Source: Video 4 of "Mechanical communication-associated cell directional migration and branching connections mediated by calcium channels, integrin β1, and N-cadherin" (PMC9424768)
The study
The authors culture primary rat airway smooth muscle (ASM) cells on Matrigel hydrogel containing 0.5 mg/ml type I collagen, and use time-lapse imaging and cell tracking to test which molecules take part in mechanical communication between distant cells.

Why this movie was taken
It tests integrin β1 (ITGB1), a cell–matrix receptor subunit. Three panels, left to right: untransfected cells ("ASM-Normal"), cells with control siRNA ("ASM-NC siRNA"; NC is taken to mean negative control), and cells with ITGB1 siRNA ("ASM-ITGB siRNA"). Cells were seeded on the gel 72 h after transfection. Images are greyscale transmitted light, with no fluorescent marker; the coloured lines are tracks of individual cells, made by manual tracking in ImageJ, and the colours only tell cells apart. The printed clock runs from 0.0 to 19.5 h, one frame every 0.5 h. The paper says most hydrogel imaging used a 20× objective; no scale bar is shown.

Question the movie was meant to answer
How do the movement and arrangement of cells on the hydrogel over time compare among the three conditions?

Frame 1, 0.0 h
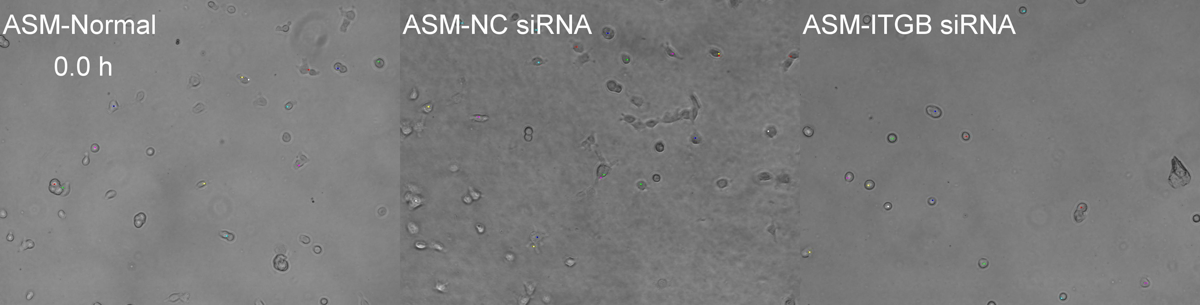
Airway smooth muscle cells normally wrap the airway and contract it. Here, isolated rat cells sit on a soft Matrigel layer laced with type I collagen. From other work, such a cell grips matrix through integrins. The β1 subunit pairs with α1 or α2 to bind collagen and with α3 or α6 to bind laminin, and talin and vinculin couple these receptors to actomyosin. Pulling on the gel can strain and align collagen fibres, so a distant cell could sense the tension and move toward its source. Knocking down ITGB1 asks whether that grip is needed both to send and to read such a signal.

The cells are at an early stage of attachment. Most untransfected cells are still round and scattered, singly or in clumps of two or three, but a few have become teardrop-shaped or put out a short, thin protrusion, probably their first adhesions. Control-siRNA cells are more crowded and further along, with several elongated and one short chain already joined. ITGB1-siRNA cells are sparse and almost all round, apart from a few small clumps. That fits weak adhesion, but one frame cannot separate it from recent seeding, and their wider spacing could itself slow any later meeting between cells.

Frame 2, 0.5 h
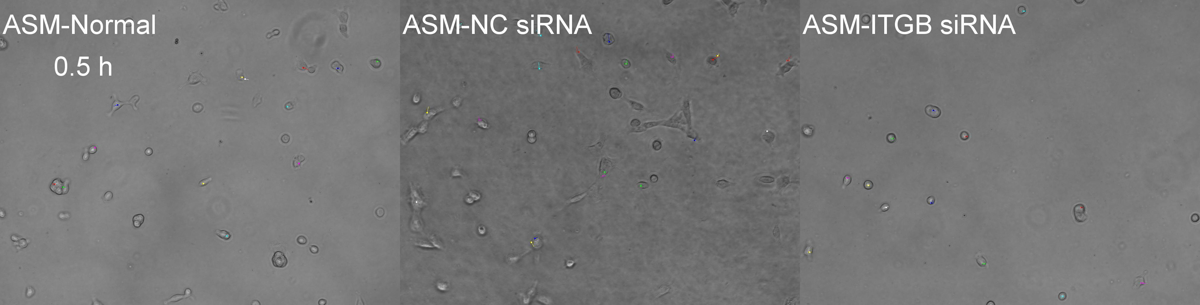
Control-siRNA cells are spreading and linking up fastest. Within half an hour their short chain has become a branched, stretched structure with thin arms between cell bodies, and cells in the neighbouring crowded group have lengthened and begun to touch end to end. Actin-driven protrusion, stabilised by new integrin adhesions and then tensioned by myosin, probably produces this; the close spacing means little travel is needed, so it does not yet show long-range attraction. Untransfected cells lag: a few now extend pointed processes, one of them in several directions, while most stay round.

ITGB1-siRNA cells stay nearly in place and mostly round, but about five of some eighteen already draw out a tail, a spiky edge or an oval shape. First attachment is therefore not abolished, perhaps because some β1 remains or other integrins serve. One doublet has rounded into a more compact pair, so its cells still hold each other, perhaps through cadherins, without spreading on the gel. The large angular body nearby has gone, so it was probably unattached debris or a loose aggregate and should not be counted as a stable clump.

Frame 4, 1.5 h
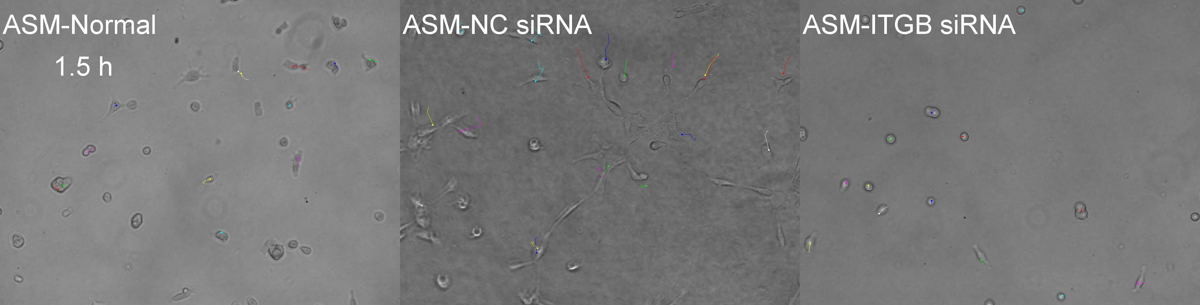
Control-siRNA cells now pull on the gel as a group. The whole field slides by less than half a cell diameter during this hour, which accounts for the slight outward shift of the lower cells, but cells above the central cluster move inward by more than this. The gel above the cluster also moves toward it, by a further sixth of a cell diameter or so, while gel below does not. That local strain is direct evidence of traction. It is much smaller than the travel of the round cells, about one diameter or more, so being carried on the gel cannot explain most of their movement. One of these cells is tethered to a spindle neighbour by a thin process that could haul it in; the other looks bare and may crawl weakly. The branched cluster meanwhile thins and joins, end to end, a chain reaching down to lower cells.

Untransfected cells spread more slowly: one becomes star-shaped, several lengthen, and one loose doublet tightens, with little net travel. In the ITGB1-siRNA panel, most cells stay round and in place, but a few become spindle-shaped, perhaps through residual β1 or other integrins such as αv.

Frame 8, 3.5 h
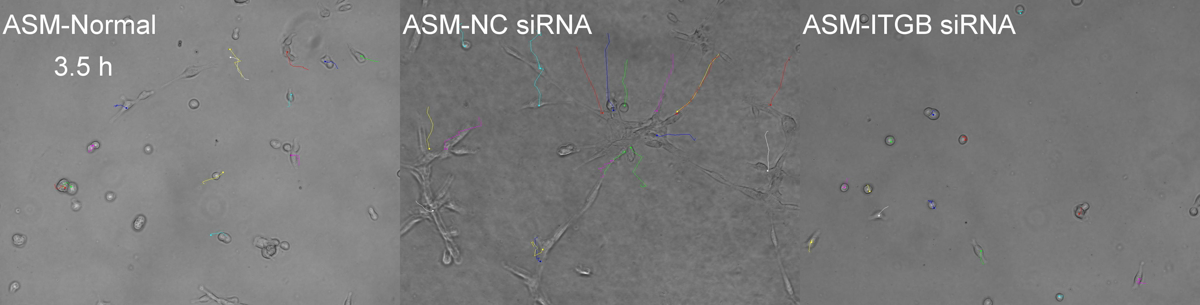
Control-siRNA cells are now gathering on a shared centre. After allowing for a downward slide of the whole field, cells above, beside and below the central cluster still move inward. Two cells above it travel while still round. One is joined to a neighbour by a short process; the other shows no contact, yet covers about two cell diameters in two hours. The gel above the cluster moves inward only about a quarter to half a diameter in that time, so traction is real but carries these cells only part of the way, leaving direct hauling or weak crawling for the rest. Their approach slows after about 2.5–3 h, when the gel close to the cluster also slows, as if its resistance had balanced myosin pull. The strand to the lower cells thins to a barely resolved thread near 2.5 h and thickens by 3 h, so links remain dynamic. Nearby, formerly round cells elongate into a second branched network, and others gather along the opposite side.

Untransfected cells form a few short end-to-end contacts but move little and without a common direction. Because they should resemble the negative control, density or attachment stage clearly matters here.

ITGB1-siRNA cells stay put. Their doublet reshapes and swivels without spreading, so its cells are mechanically active but poorly anchored; the few spindle cells lengthen and shorten without migrating.

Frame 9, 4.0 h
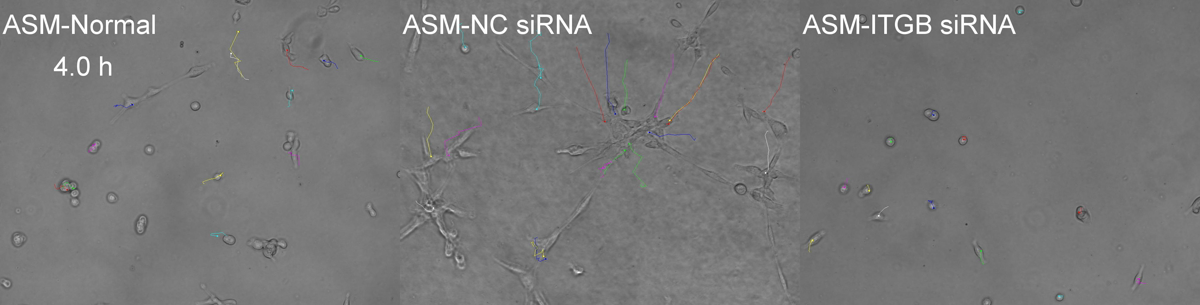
Control-siRNA cells keep pulling inward, and the long strand between the central cluster and the lower cells is drawn down to a hardly visible thread, perhaps parted at its upper end. The lower cell keeps a stout, tapered arm pointing back toward the centre, so contraction has probably strained the end-to-end contact to its limit while the cell's adhesions to the gel hold. Around the cluster, the two round cells that moved in now sit beside it and have almost stopped, and an oval cell to one side has stretched into a spindle lying toward it. The star-shaped group on the far side is also better spread.

Untransfected cells are starting to catch up: one sends a long, thin process that appears to meet a neighbour several cell lengths away. Others only close up locally, with round cells now lined up against a clump. An extra round body there could be a division or a cell newly in focus.

ITGB1-siRNA cells barely change, apart from one round cell that pushes out a blunt process, and their few spindles form no new links.

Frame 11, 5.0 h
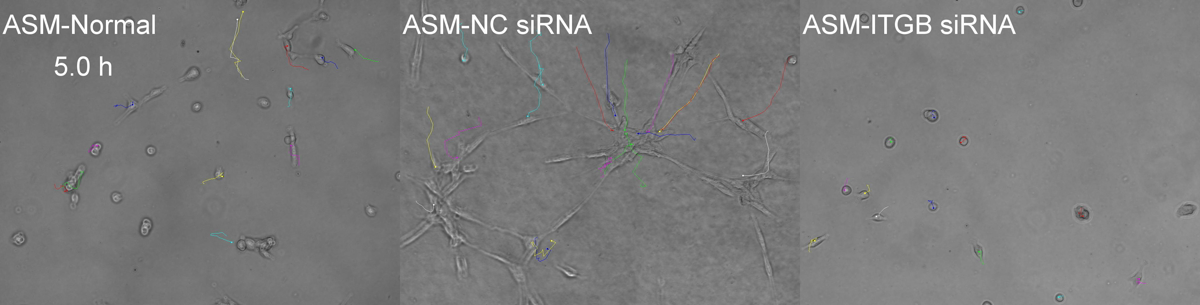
Control-siRNA cells are joining their separate clusters into one network. The lower cell's arm, nearly cut off an hour ago, clearly reaches the central cluster by 4.5 h and by 5.0 h forms a thin, straight strand, as expected of a link under tension. Chains also run from the centre to the groups on either side, and the lower cell is now bridged to the side cluster, closing loops around open gel. Cells well apart meet along fairly direct lines. Strained or aligned collagen could guide them; in fibroblast-pulled collagen, macrophages follow the moving deformation rather than fibre alignment (PMC6478854). Chance contact followed by contraction is also possible, and no fibres are resolved here.

Untransfected cells make less durable links. The long process seen at 4.0 h is gone, its far cell has rounded up, and its partners shorten together; one round cell leaves its neighbour while another joins a clump.

ITGB1-siRNA cells spread unevenly. The doublet becomes rounder and two spindles shorten in place, but a third spindle lengthens, and a formerly round cell elongates and shifts toward its round neighbour. Some therefore keep enough adhesion for short-range movement.

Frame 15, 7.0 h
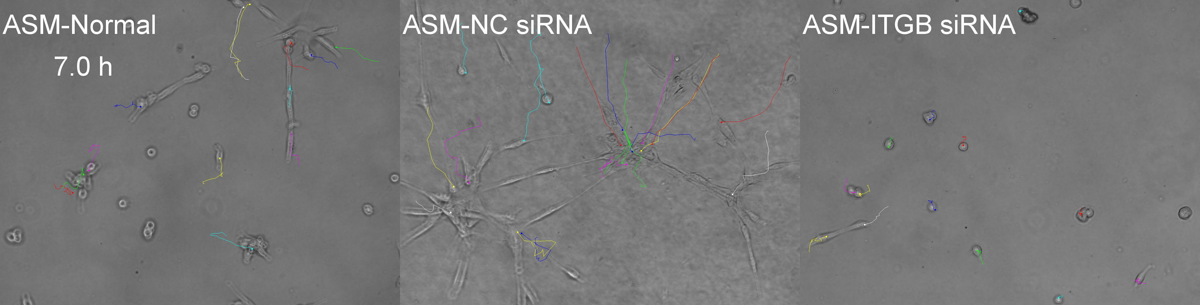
Control-siRNA cells have moved from linking up to compacting. The central cluster draws into a tight star while straight strands still join it to the groups on either side, and the denser side group opens into a radial aster. Two thick arms above the centre persist and look fainter at 7.0 h only because focus shifts, so the outer cells still hold the gel there. One spindle near the aster's edge rounds up in the last half hour, from detachment or entry into mitosis.

Untransfected cells now do the same on a smaller scale: separate cells join end to end into two straight chains, and two clumps tighten. This suggests their lag was at least partly about attachment and spacing.

In the ITGB1-siRNA panel, two nearby spindles lengthen, approach and by 6.5 h form an end-to-end pair. Incomplete knockdown or other integrins could explain this. The cell that had elongated toward its neighbour touches it at 5.5 h and then rounds up against it, leaving a close pair without spreading, as if contact replaced grip on the gel. An oval cell also rounds up, and the older doublet only reshapes in place.

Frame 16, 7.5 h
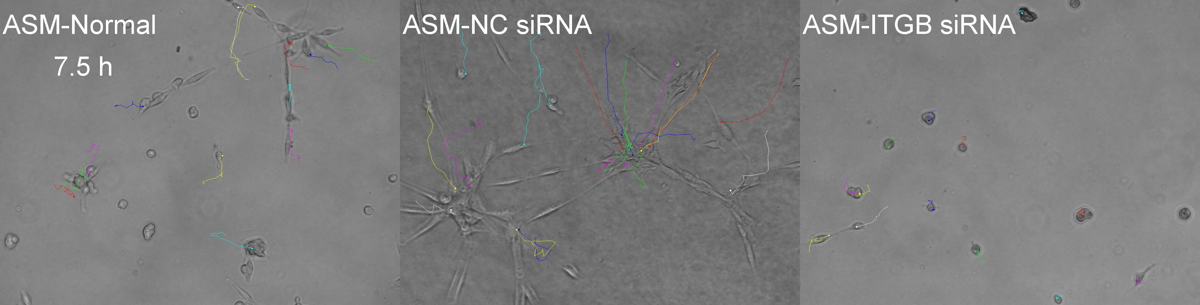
Untransfected cells change most. Their vertical chain meets several neighbours at a branched, star-shaped node, while the oblique chain reaches toward that node with a fine process, so separate chains are beginning to share a hub, as control cells did hours earlier. Focus steps at this time, so the thinner look of these chains should not be read as stretching. A clump farther down draws in its blunt arms and becomes a compact ball, with one cell now set off beside it, probably because cell–cell cohesion and cortical contraction there outweigh spreading on the gel.

Control-siRNA cells have slowed to small inward steps. The chain between the hub and the far-side group holds, and a spindle above the side aster now appears joined to one of its arms. The aster's arms stay extended, suggesting that contraction is nearly balanced by anchorage and gel resistance. A round body newly visible at its edge could be a rounded cell or a focus change.

ITGB1-siRNA cells still do not converge. The spindle pair remains linked, the doublet and the other touching pair stay together, and a teardrop-shaped cell rounds up: cohesion persists with little spreading.

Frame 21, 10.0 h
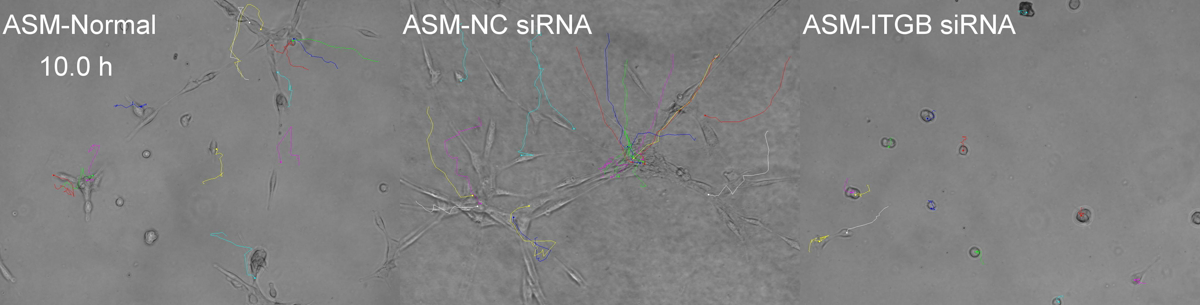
Control-siRNA cells are merging hub and side aster into one cable. Spindles between them have swung into line and joined end to end by 10.0 h, while tracked cells in the aster's core shift toward the hub, mostly after 8.5 h. The hub barely moves, probably because arms on opposite sides balance. Steady tension and aligned collagen could explain this, though fibres remain unseen. Links are still selective: the spindle above the aster slides toward it, then back, and another turns toward the hub.

Untransfected cells stretch their chains close to failure. The oblique chain thins to a fine thread between its two halves around 9.0–9.5 h but stays joined, whereas the vertical chain draws out until its lower cell is a separate spindle, so tension there probably outlasted a weak contact. Elsewhere, the compact ball stretches into a pear shape with a tail and a small clump puts out arms, so its earlier rounding was reversible.

ITGB1-siRNA cells stay isolated. One long-single round cell becomes two touching bodies at 9.0 h, each about four-fifths of the original diameter, as division would give; they do not spread. The former teardrop cell stays round.

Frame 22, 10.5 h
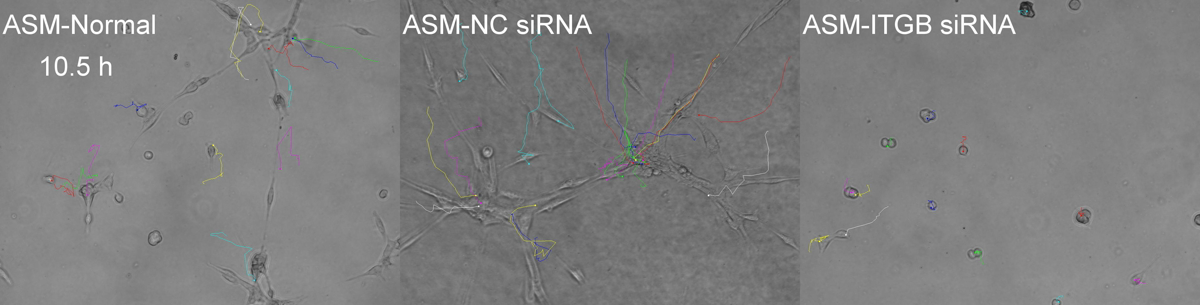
Untransfected cells restore the link they had lost. The isolated lower spindle lengthens at both ends, reaching the cells that hang from the star-shaped node above by a long fine process and the tailed clump below, so one straight chain now spans the open gel between them. The earlier break was therefore a temporary setback. Meeting along the same line could reflect persistent collagen alignment, or simply regrowth of processes between the same partners. A smaller clump also sends out a long arm while one of its cells stretches away from it.

Control-siRNA cells keep their cable between hub and side aster, but a spindle above the aster pulls in and becomes a round, bright cell at the tip of an arm. This could be mitotic entry or abrupt loss of adhesion.

ITGB1-siRNA cells remain unspread. The former teardrop cell, round for three hours, now appears as a touching pair whose members are each about three-quarters of its diameter. A stacked partner swivelling into view would more likely keep the original size, so division is the better reading, the second in this small field. These cells are probably viable, and lack spreading rather than health.

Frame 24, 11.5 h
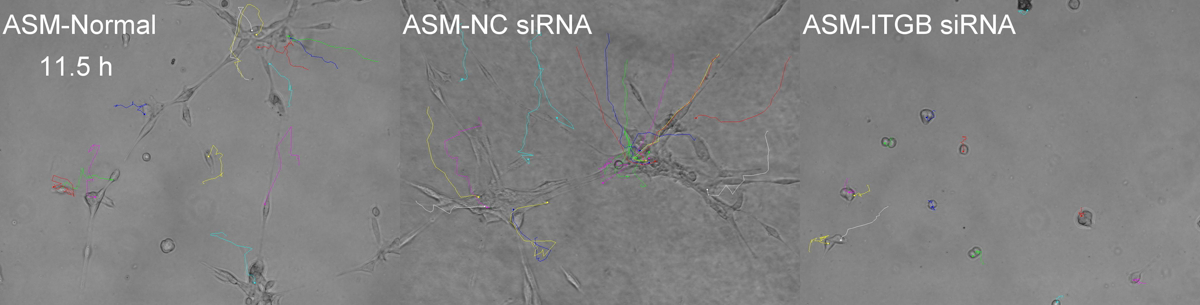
Untransfected cells keep adjusting their network by release and re-extension. The oblique chain, reduced to a thread earlier, is thick and continuous again: its spindles overlap end to end below the star-shaped node, and a nearby round cell elongates and joins them. In the vertical chain, the middle spindle moves toward the lower clump and its upper process is drawn into a very faint thread, probably because pull on its two ends is unequal. Below the smaller clump, the cell on the long arm rounds up at 11.0 h, then re-spreads farther out as a spindle with a fine process back, so losing grip is brief when adhesion can be renewed.

Control-siRNA cells keep their arms and hub. The bright round cell above the aster flattens into a spindle; no daughter pair is resolved, so I favour transient detachment over mitosis. A loop beside the hub and a gap in the cable appear as focus changes, so neither counts as remodelling.

ITGB1-siRNA cells stay put; their spindle pair shortens.

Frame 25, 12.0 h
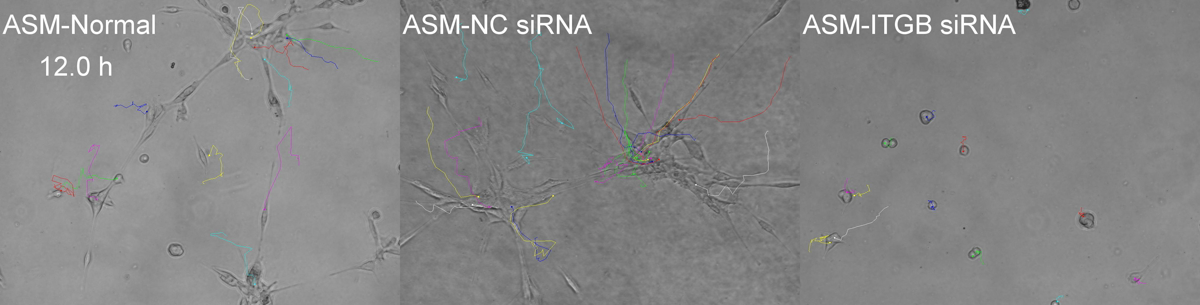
Untransfected cells lose one link while nearly making another. The vertical chain parts again: its middle spindle keeps moving toward the lower clump, and by 12.0 h a gap of about two cell diameters separates its upper process from the cells hanging from the star-shaped node. Those cells keep a short pointed tip along the same line, as if contact failed under unequal pull rather than either side losing its hold on the gel. Meanwhile the end spindle of the oblique chain extends its fine process toward the smaller clump, while the clump's outermost cell moves outward to meet it and becomes rounder. That gap is nearly closed, though contact is not certain. Two structures closing along one line would suit guidance by tensed collagen, but random probing between such near neighbours could also do it. At the clump's base the triangular cell stays stretched between its arms, while a short side cell partly retracts.

Control-siRNA cells keep their hub and side aster. Some arms differ in clarity, but focus shifts too, so I would not call this remodelling.

ITGB1-siRNA cells remain rounded and in place; their doublets persist without extending toward others.

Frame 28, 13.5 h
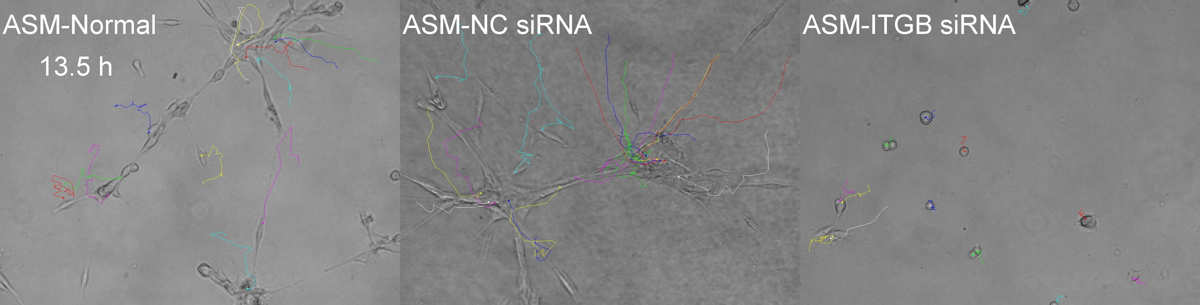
Untransfected cells complete the link left uncertain at 12.0 h. The oblique chain and smaller clump join, the clump shifting along their shared line and stretching from a triangle into a spindle-like strand. A nearby round cell drifts onto this line and is in it by 13.5 h. A separate spindle extends a long, straight process up to the chain. Near the lower clump, a compact round body starts moving toward a spindle before clear contact, meets its fine process by 13.0 h, then moves inward with it. Gel displacement could start that motion and direct pulling finish it, though weak crawling remains possible.

Control-siRNA cells keep compacting: a tracked cell steps toward the hub, while spindles above the side aster shorten and round together.

ITGB1-siRNA cells mostly stay put, and most tracked ones are still within about two cell diameters of where they began. The exception is local: the touching pair, now one teardrop-shaped body carrying both tracks, sends a thin process to the shortened spindle pair by 12.5 h and is drawn toward it as that pair re-lengthens. Residual β1 or other integrins may permit this short-range gathering.

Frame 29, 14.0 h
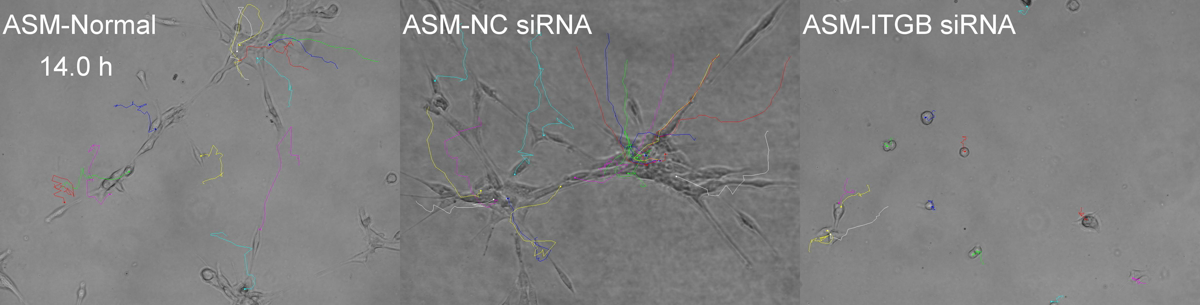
Untransfected cells are drawing the middle of their oblique chain together, and its newest link appears to be giving way. The round cell and the spindle above it shift down the line toward the clump while the clump moves up to meet them, so adjoining cells close in from both sides, as expected if actomyosin shortens the chain internally. The end spindle moves slightly outward, and a faint gap opens between its tapered process and the fan-like edge of the clump. Pull has probably exceeded that contact while the spindle kept its grip on the gel. The separate spindle below the chain stays in place, but its long process to the chain fades as focus changes, so that link is uncertain.

Control-siRNA cells keep their hub, cable and aster. Long arms stand out abruptly around the hub, including a thick one above it, but the whole field has refocused, so I do not read this as new growth.

ITGB1-siRNA cells stay put, and their pairs persist as touching bodies. The large doublet and one small round cell now carry fine processes, the first sign of renewed probing of the gel. The spindle pair shortens beside the teardrop-shaped pair, forming a small, close group.

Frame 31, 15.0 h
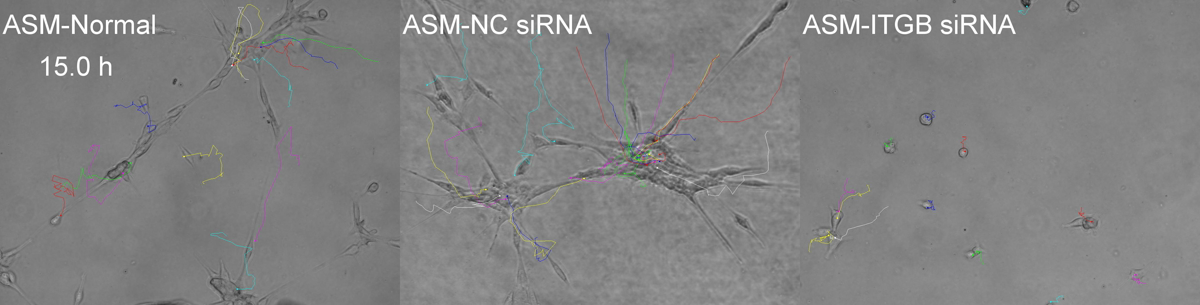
Untransfected cells tighten their oblique chain into one straight cable, at the cost of its outer end. A cell body moves off the star-shaped node into the thin stretch below it, and a fan-shaped neighbour reaches the chain and becomes rounder against it. The end spindle, freed from the clump, first extends away by 14.5 h, then gathers into a small rounded body with fine processes at 15.0 h, as if myosin shortened it after tension or adhesion changed.

Control-siRNA cells keep feeding the hub: a tracked cable cell continues toward it, more slowly after 14.5 h. Two parallel arms above the side aster now look like one strand, perhaps zipped together by tension.

ITGB1-siRNA cells begin to spread at last. One member of the large doublet stretches out as a spindle by 15.0 h while its partner stays round, the pair left by the later division starts to flatten and push out edges, and a small round cell elongates. The teardrop-shaped pair and the spindle pair now form one four-cell star. None of this reaches across open gel yet, but several cells changing within an hour suggests a shared rise in usable adhesion, from slow attachment or returning β1.

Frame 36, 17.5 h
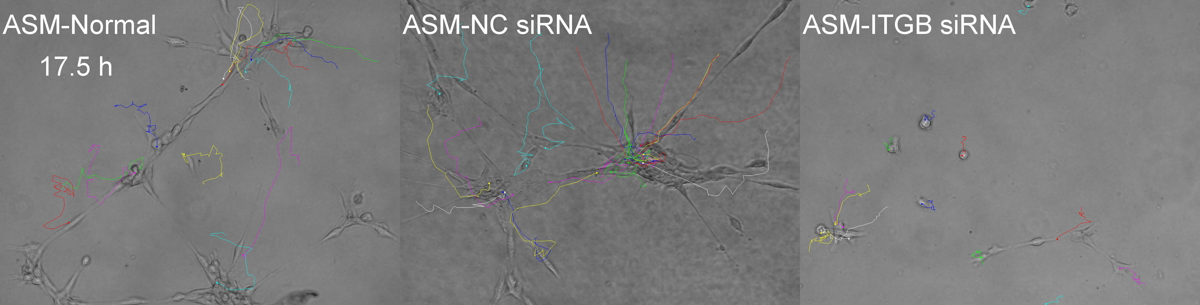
ITGB1-siRNA cells now show that their block is incomplete. The spindle that emerged from the large doublet crawls away from its partner from about 16.0 h, trailing a thin tail. Meanwhile that partner spreads and sends a process toward a lower cell, which reaches back, and the two are joined by 17.0 h. On the other side the later-divided pair lengthens, and by 17.5 h it meets the travelling spindle end to end, so about five cells form one bent chain across what had been open gel. Recovering β1 is possible this long after transfection, as is slow adhesion through residual β1 or αv integrins. Processes extending toward each other could reflect gel tension, though so few cells cannot exclude chance. In the four-cell star, one spindle rounds up at 17.0 h. Upper knockdown cells stay round, so the defect looks more like delayed, uneven spreading than permanent loss.

Untransfected cells restore their oblique chain: the rounded end spindle re-extends by 15.5 h, and a long straight strand now joins the chain's clump to a lower group.

Control-siRNA cells keep their hub, but its long lower arm thins to a thread with a small bulge near its tip, probably as cytoplasm drains inward while the tip holds the gel.

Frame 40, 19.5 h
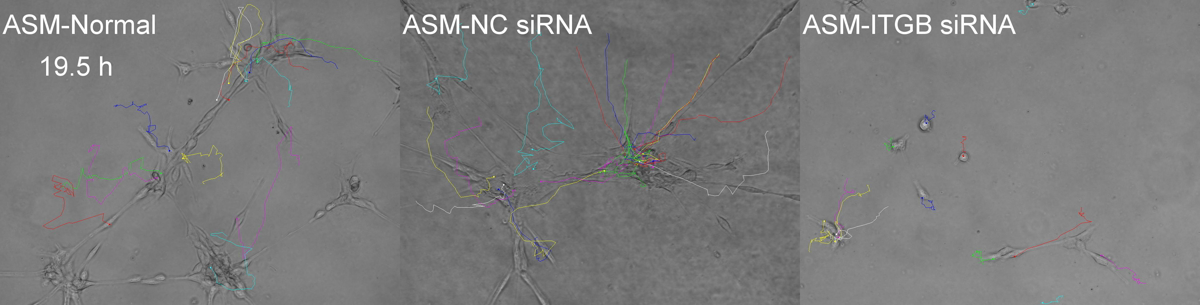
ITGB1-siRNA cells compact the chain they built late. The travelling spindle keeps moving along it until it lies against the later-divided pair by 19.5 h, and the lower cell slides in toward the central node, so knockdown cells that do grip the gel pull themselves together much as controls do. In the four-cell star, the cell that had rounded up flattens again by 19.0–19.5 h. Upper cells stay mostly round and isolated, so knockdown delays and limits assembly without abolishing it, with low density still a confounder.

Untransfected cells gather into compact star-shaped hubs joined by straight strands. A new chain links the two lower clumps, and a strand to the oblique chain shortens around 18.5 h, then re-extends. The long strand to the outlying group thins and may part by 19.5 h as its spindle beads up toward that group, probably tension exceeding contact.

Control-siRNA cells compact their hub further, and the chain below the side aster forks into a taut Y. The bulge on the hub's long arm remains as a bead smaller than a cell body once the thread to the hub fades, which suits a fragment left by a retracting arm; the spindle beside it is a separate, older neighbour.

